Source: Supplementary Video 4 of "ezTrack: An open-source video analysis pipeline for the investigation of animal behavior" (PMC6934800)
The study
The authors present free software that finds an animal's centre of mass in each video frame, or scores freezing, and test it on videos of adult male C57BL/6J mice in several behavioural tasks.

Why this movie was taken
To show tracking output synchronised with a neural recording. One well-trained, water-restricted mouse wears a head-mounted Miniscope imaging calcium activity in hippocampal CA1 on a 2-metre linear track, with water rewards given alternately at each end. Top: the track, with a red cross that should be the tracked centre of mass. Lower left: calcium traces by Unit ID, on an axis labelled in seconds; the dotted line at 0 is presumably the current moment. Lower right: processed Miniscope video; colours only tell cells apart. The calcium indicator, playback speed and image scale bar are not given; there is no running clock, and many frames are repeats.

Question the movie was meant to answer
Can position and calcium recordings be viewed together frame by frame, and how, if at all, does each cell's activity relate to the mouse's position?

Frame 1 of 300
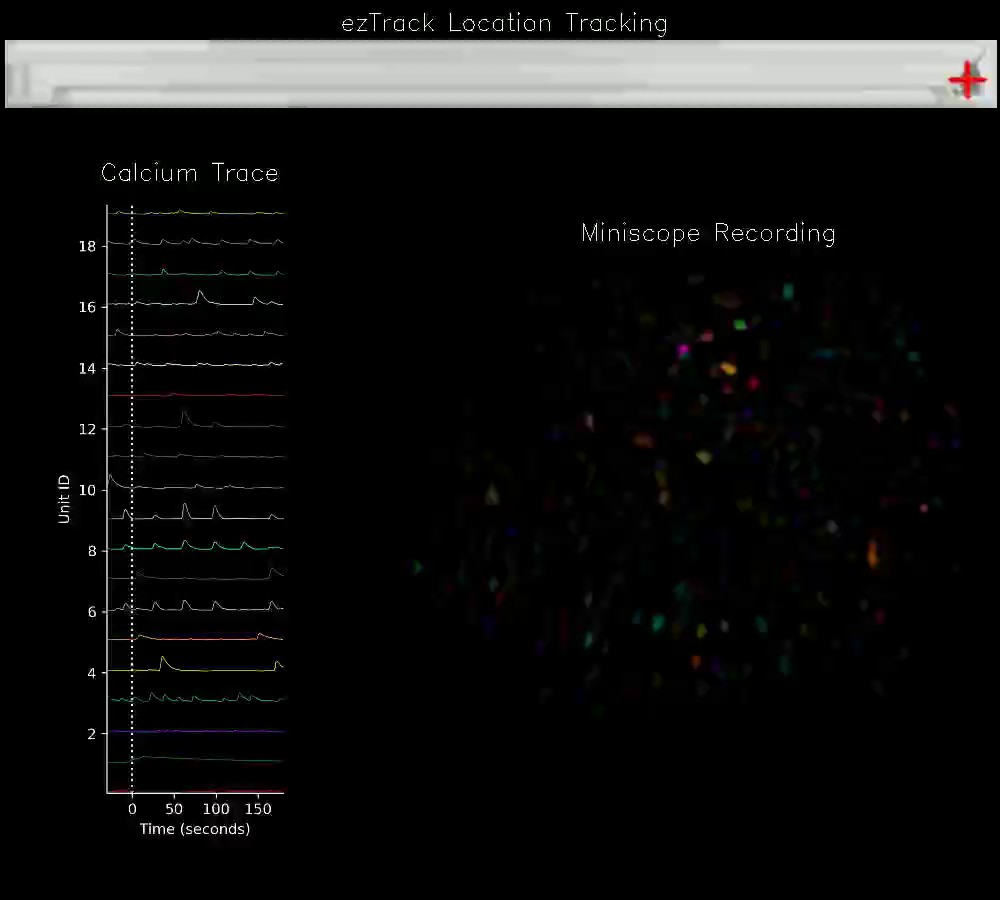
The system is a foraging mouse and the CA1 neurons of its hippocampus. In rodents, many CA1 pyramidal cells are place cells: inputs from CA3 and entorhinal cortex drive each to fire in a restricted part of an environment, and on linear tracks often in only one running direction. Spikes admit calcium through voltage-gated channels, so an indicator brightens quickly and then fades over a second or more as calcium is cleared, outlasting the firing. Thirsty and well trained, the mouse should shuttle between the water sites, so a position-tuned cell should fire repeatedly, once per lap or traverse.

The mouse is now at one end of the track, presumably at or near a reward site, though drinking cannot be resolved. CA1 activity is sparse: a handful of cells are bright among many dim ones, and most plotted units lie near baseline at the dotted line. Units 6, 8 and 9 have just finished small transients, and their traces ahead show several near-coincident peaks roughly 35 axis seconds apart, as shared lap-locked fields would produce. Unit 4 peaks far less often, and unit 2 is almost flat. Reward, speed or direction could also set such a rhythm, and one position cannot show spatial tuning.

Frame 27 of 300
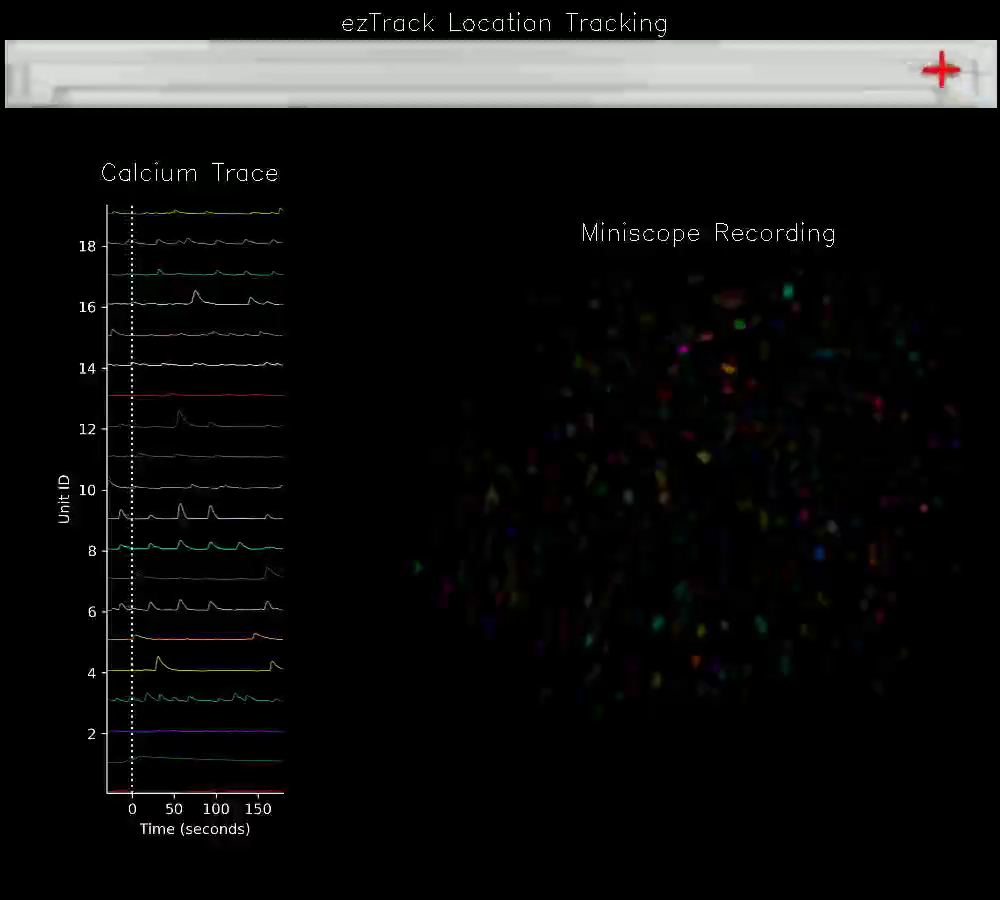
The mouse completes its turn at the end of the track and is just starting to leave, and its CA1 ensemble is beginning to change. Its body lies across the track for about two-thirds of the interval, then swings into line with it, head inward and tail trailing toward the end wall, while its tracked centre shifts inward by only about 5 cm. That fits finishing at the reward site and turning to run, though licking is not resolved.

Several of the brightest cells fade, as expected when firing stops and calcium is pumped out, while a few previously dark cells brighten as the mouse turns and pulls away. These new cells could be coding the turn or the start of the outbound run, but reward ending, heading or rising speed would fit equally well. Among the plotted units, unit 7 has begun a brisk rise at the dotted line, the slow unit 1 is already partly raised and unit 5 is only at the foot of its transient, while 6, 8 and 9 stay low.

The traces advanced about 5 axis seconds, yet some transients decay over 10 or more, slow for common indicators, so the axis may not be true seconds.

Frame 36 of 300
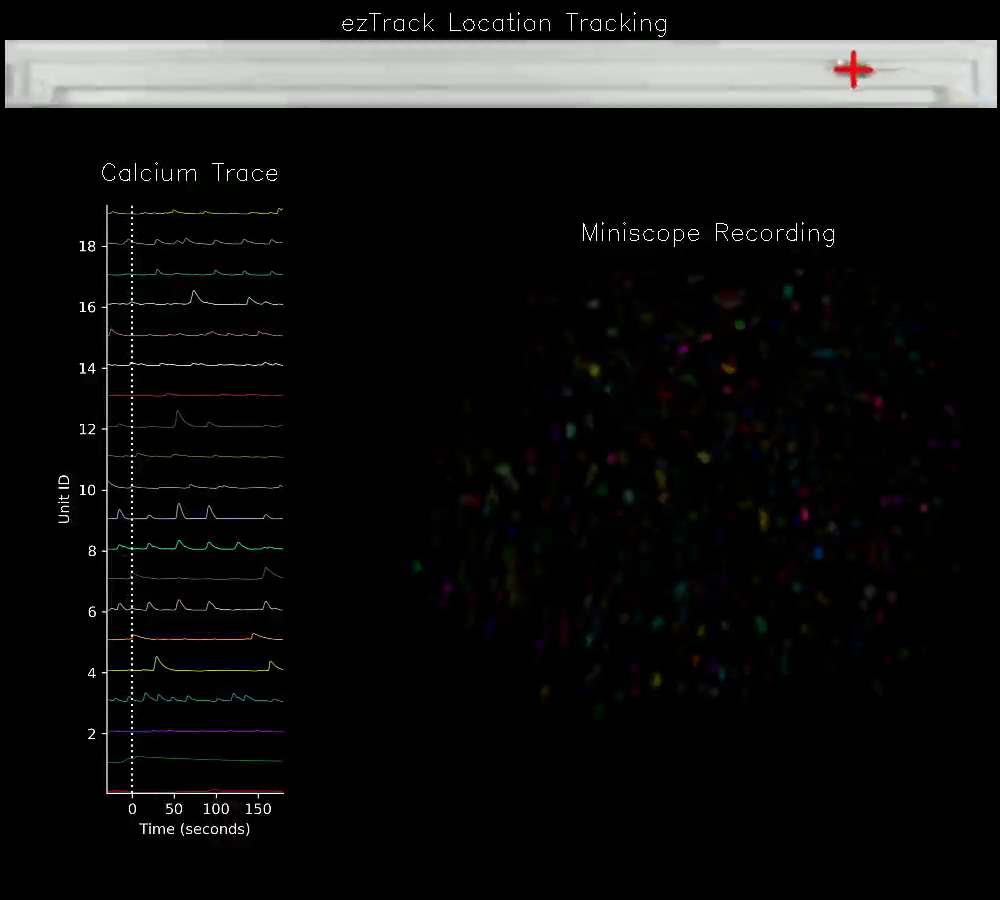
The mouse is now under way on its outbound run, and the set of active CA1 cells is shifting further. Its centre of mass advances about 18 cm, in small and fairly even steps with a slight quickening at the end. Its tail trails toward the reward end it left, so it has completed the turn and faces the far end.

Cells bright at the end zone fade gradually, probably because firing has dropped and calcium is being cleared. Others brighten over the same stretch and stay bright, including several on the opposite side of the field from most of the fading ones. CA1 place cells are usually scattered with little regard to where their fields lie, so this side-to-side difference need not mean a map. A handover to cells tuned to this stretch or direction fits, but so does increased running speed. Some cells barely change, perhaps through slow decay.

Among the plotted units, 7 has just reached its crest, so it rose with the turn and first few centimetres of running, and 5 is still climbing; 1 stays raised, while 6, 8 and 9 remain quiet. A repeat pass is needed to test place tuning.

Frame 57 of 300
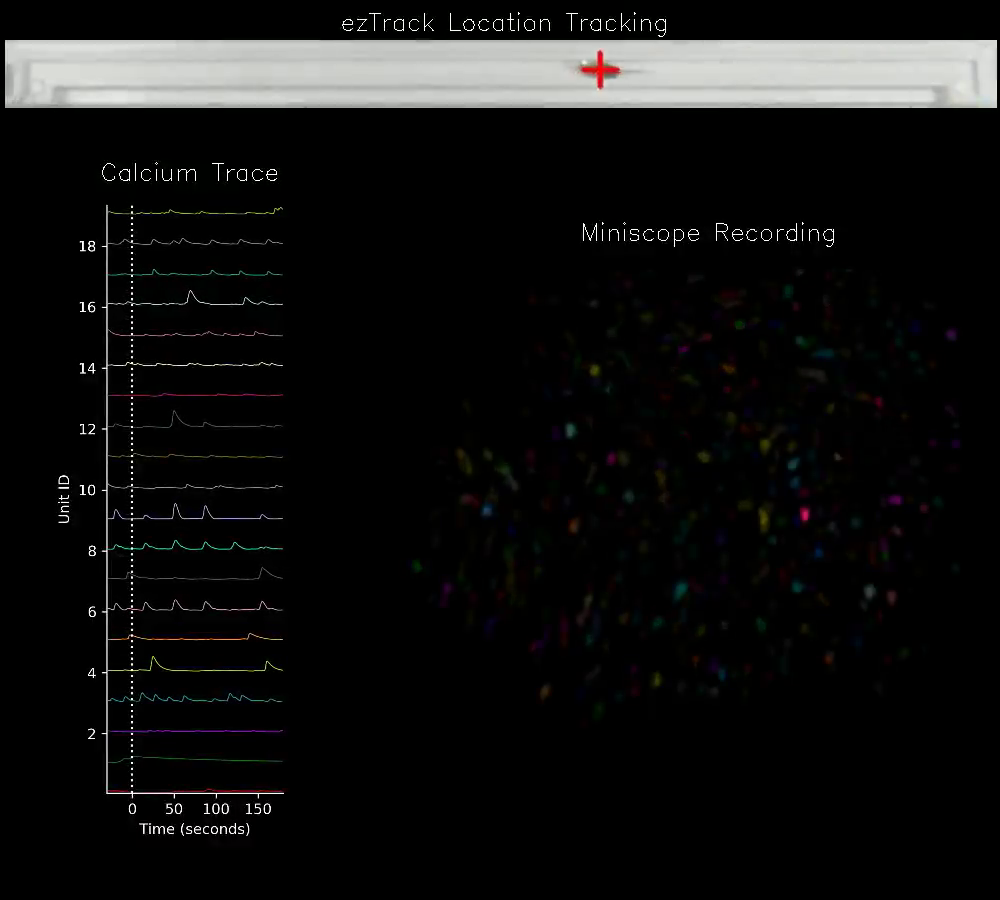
The mouse is in the steady phase of its run, and CA1 cells are joining in one after another along the way. Its centre of mass advances about 50 cm, nearing mid-track, at a roughly even pace after a slightly slower start. One cell brightens early in this stretch and stays bright, two on the far side of the field come up by about its middle, and a small group near the first appears only at its end. Several cells active nearer the reward end keep fading.

Staggered onsets at fairly constant speed and heading are what successive place fields would produce, and they make a simple response to speed less likely for the later cells. Elapsed time or distance since leaving the reward could give the same order, and lingering calcium blurs where each cell stopped firing.

Of the plotted units, 5 is past its crest, 1 remains on its plateau, and 6, 8 and 9 stay quiet, so none of these three marks the stretch crossed here in this direction.

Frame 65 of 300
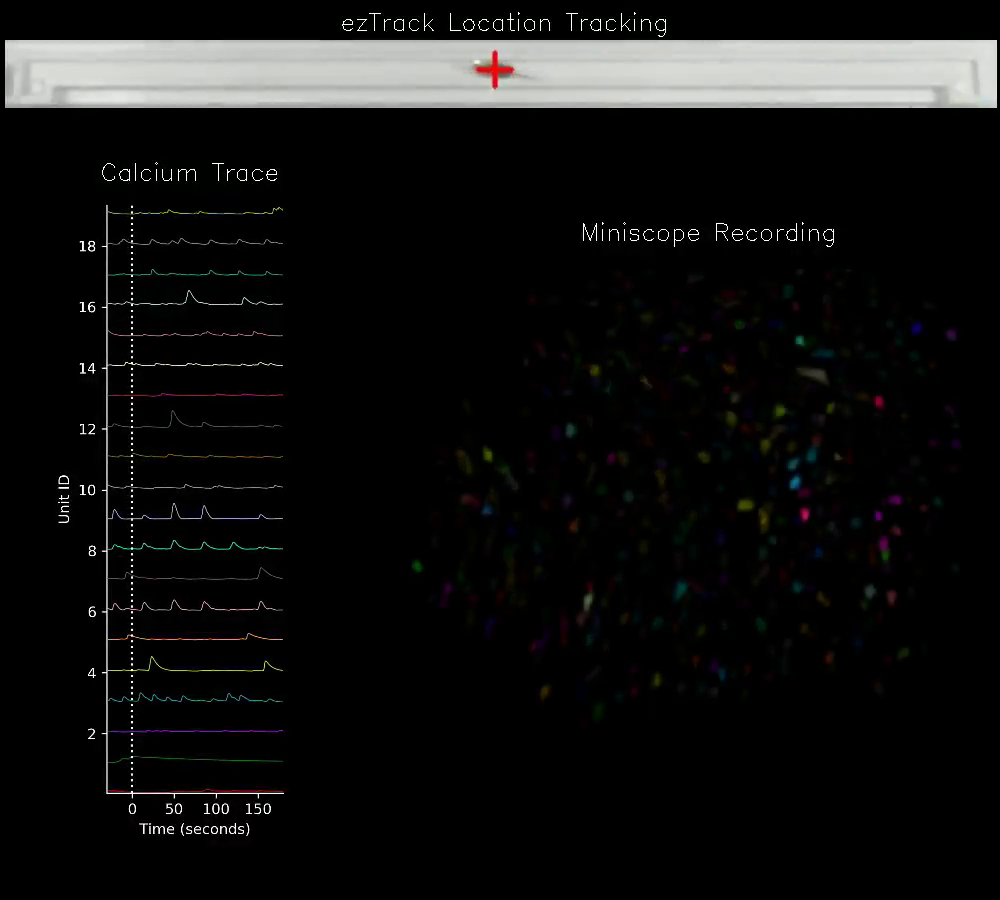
The mouse is crossing mid-track at a steady run, and a large group of CA1 cells switches on in quick succession. Its centre advances about 22 cm at a nearly even pace, with no turn. Two dim cells, far apart in the imaged field, brighten first. Then well over a dozen widely scattered cells reach half of their rise while the mouse covers only about 15 cm, far closer together than the spaced onsets of the previous stretch. The cell that came on earlier in the run stays bright, while a few others dim slightly.

With pace and heading nearly constant, a change of speed or direction does not explain this. Many place fields starting near the middle of the track could, for instance around a landmark there, but so could a shared population event, elapsed time or distance from the last reward. One pass cannot choose between them, and lingering calcium blurs how close in time the firing was. The cells' wide scatter agrees with the weak topography known for CA1.

Among the plotted units only 11 starts a small, slow rise; 5 declines and 6, 8 and 9 stay low, so the displayed traces miss most of this recruitment.

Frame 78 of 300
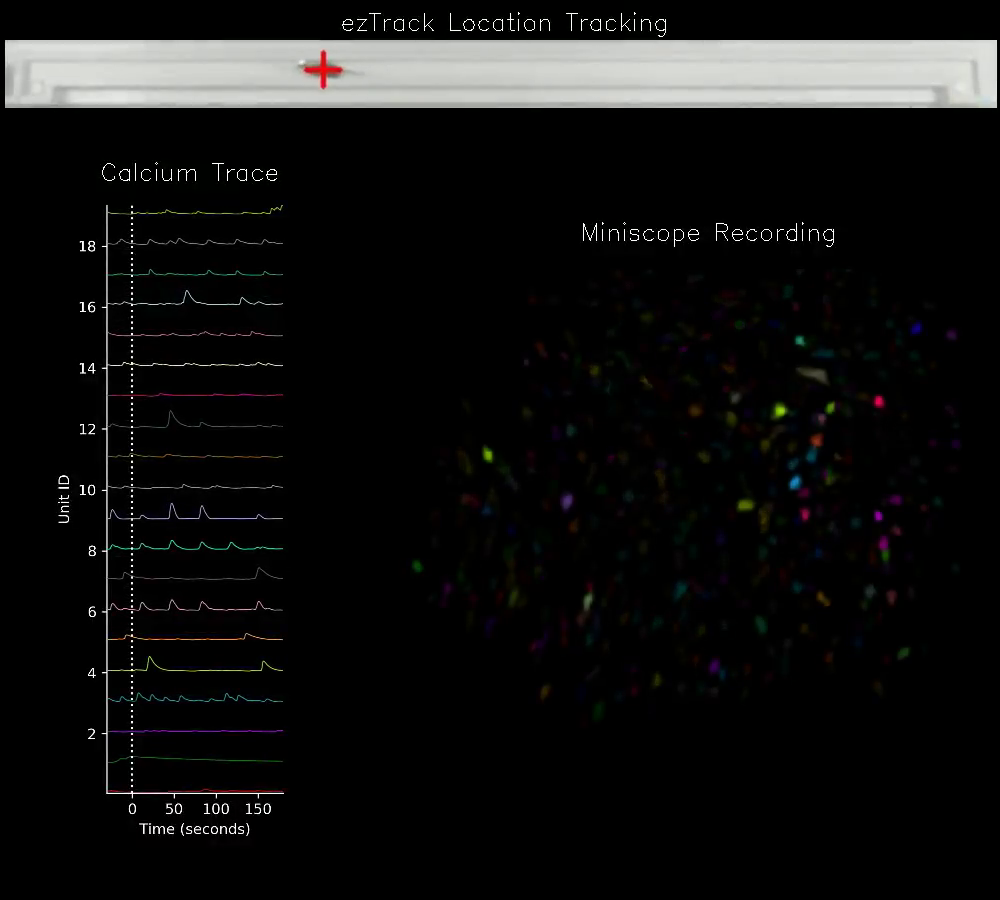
The mouse keeps running toward the far end, and CA1 is handing over to another scattered set of cells in the second half of the track. Its centre of mass advances about 35 cm at a fairly steady pace, with no turn and no clear braking. Two widely separated cells that were dim at mid-track brighten strongly first; another pair far from each other follows, and a few more rise only near the end of the stretch. One of the cells active before mid-track fades, and others dim slightly.

Staggered onsets combined with fading again fit successive place fields, though time or distance from the last reward would do the same. Several cells stay bright throughout, perhaps because calcium outlasts their firing.

Units 6, 8 and 9 remain quiet. Their next peaks lie about 12 axis units ahead, whereas at this pace the mouse should reach the end in about 6, so they probably mark the far end or the return run rather than this approach.

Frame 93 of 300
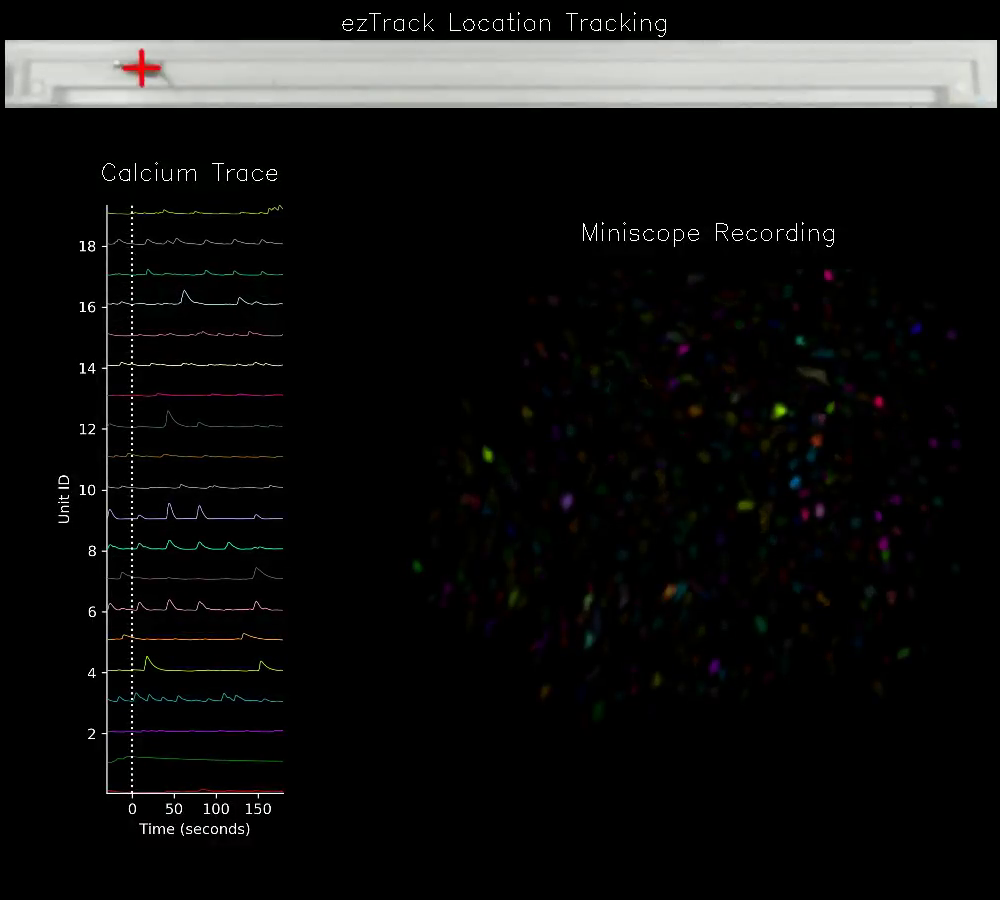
The mouse is closing on the far reward end, and CA1 is recruiting yet another scattered set of cells for the last part of the run. Its centre of mass covers about 37 cm and ends roughly 20 cm short of the end, the pace easing slightly, perhaps an early braking for the reward.

The first third brings little new activity. Then one cell strengthens, a distant one and another near the first follow, and in the final quarter two widely separated cells brighten, joined last by a cell beside one already active. Meanwhile a cell from before fades and a few others dim slightly, as expected when firing stops and calcium is cleared. Late fields near the goal fit this order, but reward anticipation or slowing could also drive it.

Several cells lit earlier remain bright, so brightness alone overstates how many are firing now. Units 6, 8 and 9 stay quiet, with their next rises still ahead of the dotted line, consistent with activity after arrival.

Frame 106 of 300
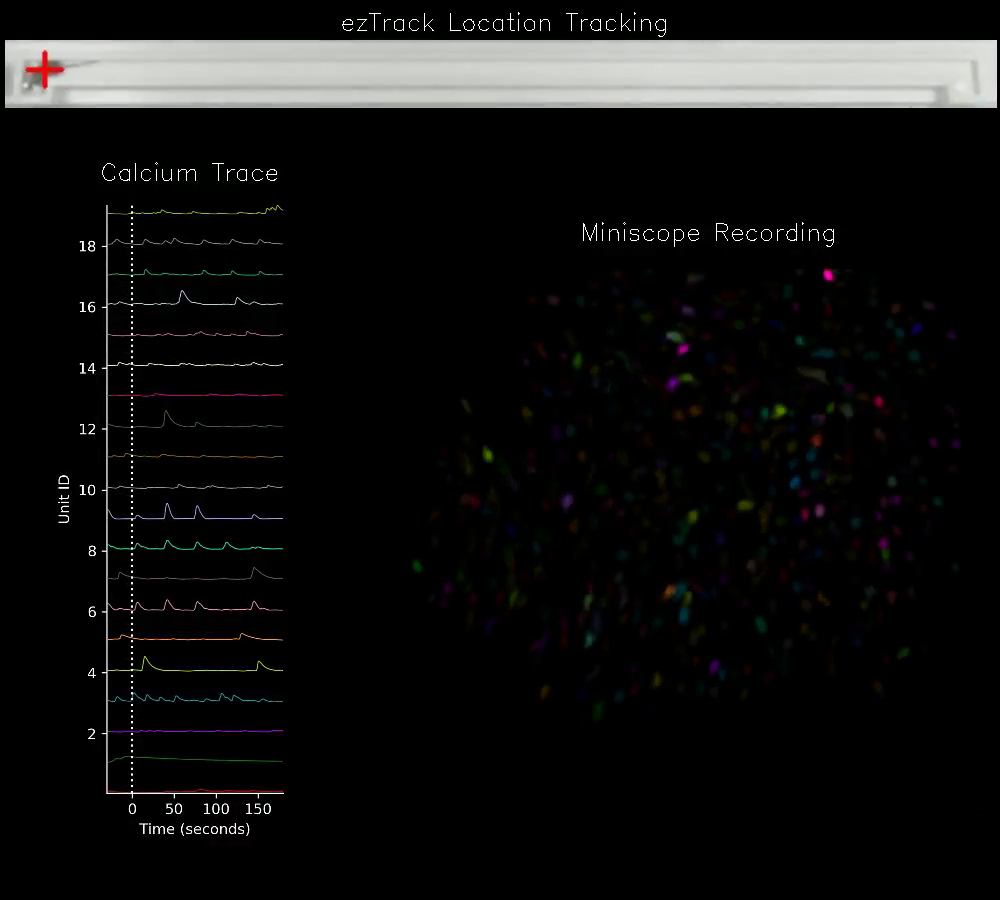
The mouse brakes into the far reward end, and another set of CA1 cells joins in as it does so. Its centre of mass covers the last 20 cm or so, with steps shrinking to about a third of their earlier size. The tail still trails back along the track, so it has not yet turned for the return run.

One cell near the edge of the field strengthens early. By mid-interval a loose cluster brightens, along with a distant cell and one in the lower part of the field, while the mouse is still moving quickly. These onsets precede most of the braking, so fields near the goal or reward anticipation explain them better than stopping. The bright cell carried over from the run dims as the mouse slows, probably through calcium clearance after its firing drops.

Unit 3 is at a small rise, but 6, 8 and 9 remain low, their peaks roughly 7 axis units ahead. Arrival alone has not yet engaged them; the reward stop or departure could.

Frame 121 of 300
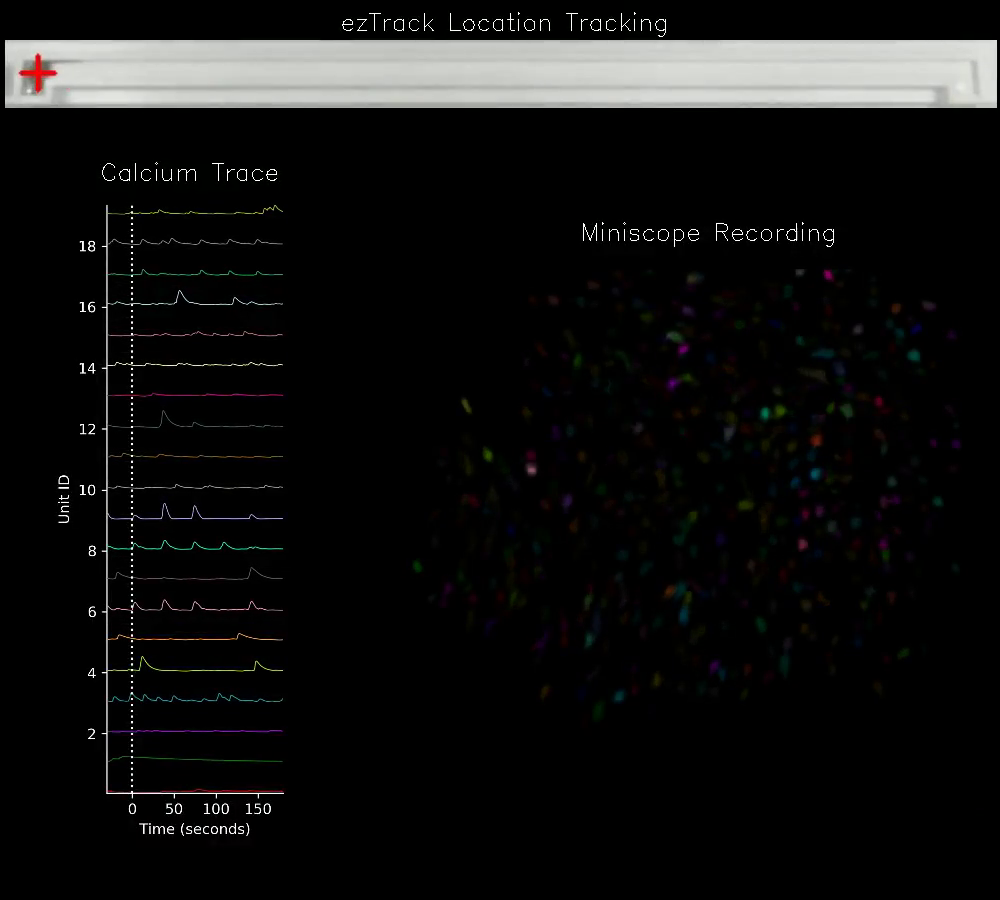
The mouse has stopped at the far reward end, yet CA1 keeps recruiting cells while its position hardly changes. Its centre of mass creeps only about 1 cm farther and settles, with the tail trailing back along the track and the Miniscope-bearing head turned toward the side wall. It is probably at a water site there, though licking cannot be resolved.

The bright cell carried over from the run keeps dimming, and several approach cells fade with it, as expected when firing drops and calcium is cleared. About a dozen widely separated cells brighten in the first half of the interval, right after arrival; a lull follows. With the body nearly still, whole-body position cannot by itself explain these onsets; reward, head movement, time since arrival or slow indicator rise could. In resting rodents, CA1 often shifts from theta to sharp-wave ripples, but calcium imaging cannot show that switch here.

Unit 3 is near the crest of its rise, which began during the braking. Units 6, 8 and 9 are just reaching the foot of their next transients before any departure, which favours the reward stop over the return run as their trigger.

